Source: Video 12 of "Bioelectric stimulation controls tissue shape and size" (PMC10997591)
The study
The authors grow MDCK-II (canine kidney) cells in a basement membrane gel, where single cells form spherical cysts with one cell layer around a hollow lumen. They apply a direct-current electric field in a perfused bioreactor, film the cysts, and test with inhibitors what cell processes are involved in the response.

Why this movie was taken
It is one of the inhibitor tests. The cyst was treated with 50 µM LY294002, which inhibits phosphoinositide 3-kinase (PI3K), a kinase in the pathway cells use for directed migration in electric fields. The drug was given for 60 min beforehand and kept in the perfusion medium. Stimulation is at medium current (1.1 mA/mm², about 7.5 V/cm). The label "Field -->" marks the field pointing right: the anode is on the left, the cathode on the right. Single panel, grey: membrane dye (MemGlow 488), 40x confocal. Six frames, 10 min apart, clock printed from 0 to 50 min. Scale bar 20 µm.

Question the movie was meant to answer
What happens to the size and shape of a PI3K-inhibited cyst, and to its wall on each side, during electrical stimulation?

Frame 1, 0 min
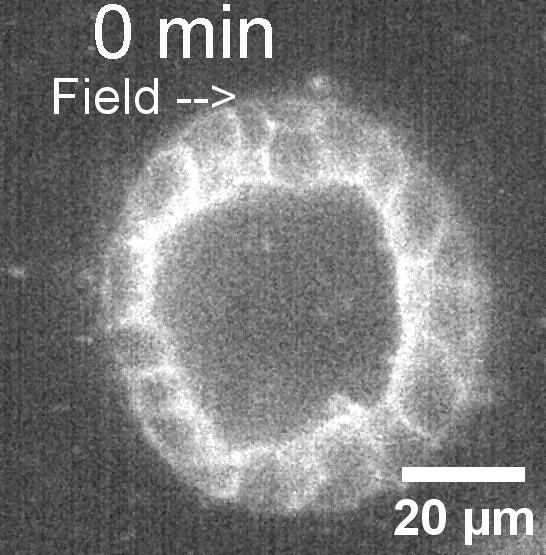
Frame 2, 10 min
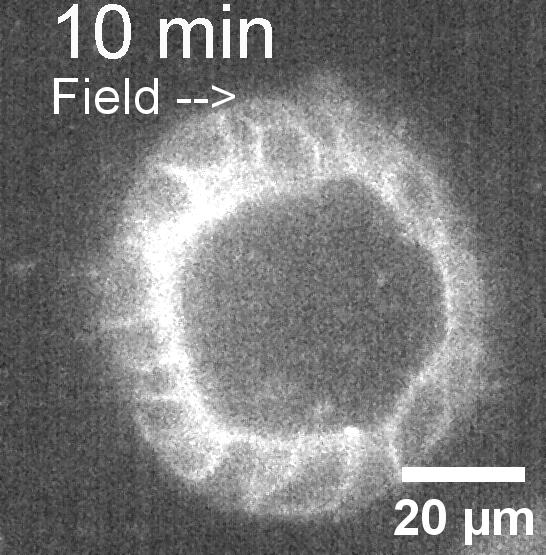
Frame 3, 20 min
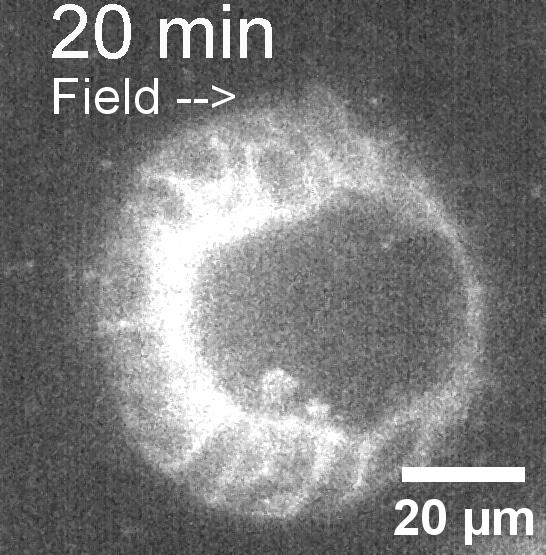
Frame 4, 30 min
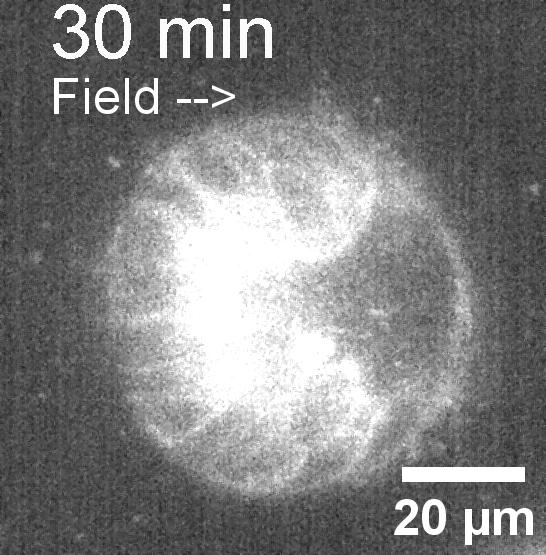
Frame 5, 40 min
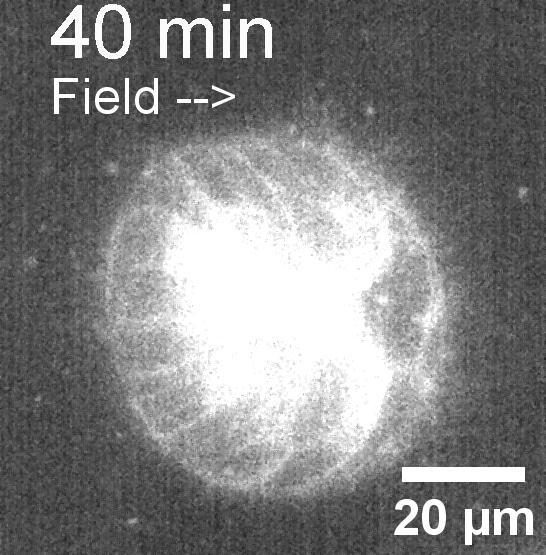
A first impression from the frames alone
PI3K-inhibited cyst overturns its starting asymmetry within 10 min and builds tall cells toward the anode. Seen: the anode wall goes from about 8 to 13 to 15 µm and the cathode wall from about 15 to 6 to 3 µm, while the outline stays near 62 by 67 µm. The wall that was thickest at the start becomes the thinnest, so the existing shape was reversed, not amplified. From the notes on the same study: untreated cysts thicken toward the cathode and LY294002 monolayers advance toward the anode. Inference: losing PI3K signalling exposes an opposing, anode-directed response instead of leaving the cells blind to the field. Most of the change falls within the first 10 min, so the competing pathway would have to be fast. This is one cyst in one plane.

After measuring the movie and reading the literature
Blocking PI3K makes a cyst thicken toward the anode
In one drug-treated kidney-cell cyst, an electric field thinned the wall that was slightly thicker at the start and built up the opposite, anode-facing wall, which is the reversed response the authors themselves report and plot for a group of cysts.

What could not be tested comes first: there is one LY294002 cyst, in one plane, with no second cyst, no reversed field, no drug-only control, no nuclei and no PI3K readout.

What is seen is clear. The cathode-facing wall falls from 15.0 to 8.0 to 3.3 µm over 20 min while the anode-facing wall rises from 11.4 to 14.4 to 18.4 µm. All nine edge rules keep the reversal. The lumen centre moves from 1.8 µm on the anode side of the cyst centre to 9.1 µm on the cathode side, with little change in total, lumen or wall area. Tissue is redistributed and this section does not inflate.

Three measurements weaken the first reader's wording. The starting asymmetry is small. Only cathode thinning happens mostly in the first 10 min; anode thickening and lumen shift are larger in the second 10 min. The anode height rests on hazy, saturating pixels.

In the comparison movies, 0 of 4 untreated cysts become thickest at the anode under a steady field; Movie 8, the one measured, does the opposite. Movie 7 inverts a larger asymmetry within about 15-30 min of a field reversal, so overturning an existing shape on roughly this time scale needs no special pathway. This cyst's wall did thin faster than Movie 8's, but with one cyst each that is no evidence of a fast pathway. The LY294002 monolayer extends its anode-side edge, though over hours.

The paper uses this very movie to report the reversal. Fig. 5e shows the group shift in 37 inhibited cysts, and its starting range spans both signs. Fig. 5f attributes the group effect to cathode-side thinning, with no significant anode-side change. Tall anode cells are therefore a feature of this cyst or this section, and not the general result.

The best explanation is reversed electrotaxis around the shell, about 80% and inferred. An opposing pathway exposed by PI3K loss is plausible, and the dose effect (25 µM stalls, 50 µM reverses) and Dictyostelium switching fit it, but nothing here tests it, and off-target action remains open.

One loose end is that from 30 min the visible lumen nearly vanishes and the outline shrinks, although the caption says 'inflating'. Fig. 5d shows another inhibited image with an open lumen at 100 min, so this is not general either. Saturation and a single plane prevent a verdict. The finding is real and already in the source paper.

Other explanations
1. Tilt or focus drift, giving an oblique cut of the anode wall. For: anode-side haze, one plane, shrinking outline after 20 min. Against: outer area nearly constant over 0-20 min, and an oblique cut lengthens a wall and would not thin the cathode wall to about 3 µm. About 10% as the main cause; it may well add to the anode height.
2. Passive shift of the lumen with stretching of the weaker side. Against: lumen area did not grow, and the wall that thinned was the slightly thicker one. About 5%.
3. Off-target action of 50 µM LY294002. Not excluded: no second inhibitor or PI3K readout in the passages read. This affects the mechanism and not the direction, so it is not counted as an alternative to the reversal.
4. Chance direction in one cyst. Against: Fig. 5e, 37 inhibited cysts, group shift in the same direction, P < 0.05. About 5%.
5. Competing pathway exposed by PI3K loss (first reader). Compatible with the stated dose effect (25 µM stalls, 50 µM reverses), but untested.

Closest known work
Nearest: PMC10997591 (the source, opened). Same movie, drug, dose, field, reversal and electrotaxis explanation. Left over: the per-frame time course of this one cyst, its small opposite start, its anode-side growth and its late lumen loss.
PMC6036678 (review, opened at matching passages): PI3K in electrotaxis, and in Dictyostelium PI3K and cGMP mediating cathode-directed migration with switching to anode-directed. Same idea of opposing drives; single cells, no cyst.
PMC8201722 (opened at matching passages): PTEN and myosin II redistribute within about 1-3 min of a field in Dictyostelium. Fast signalling is known; the passages read show no reversal of this kind.
The keratocyte reversal by PI3K inhibition is cited by the source as refs 90 and 91; my searches did not return those papers, so they were not opened.

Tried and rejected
A fixed-threshold lumen mask was rejected, because haze shrank the lumen and biased its centre toward the cathode; replaced by half-maximum edges on radial lines and nine edge rules. Wall values in frames 4-6 were rejected (saturation). A claim that the drug-treated response is faster was rejected, with one cyst per condition. A positive check on untreated Movie 8 found the expected opposite change. Correction to my first draft: it named a blebbistatin movie (Movie 6) in the tally; that file was never opened.

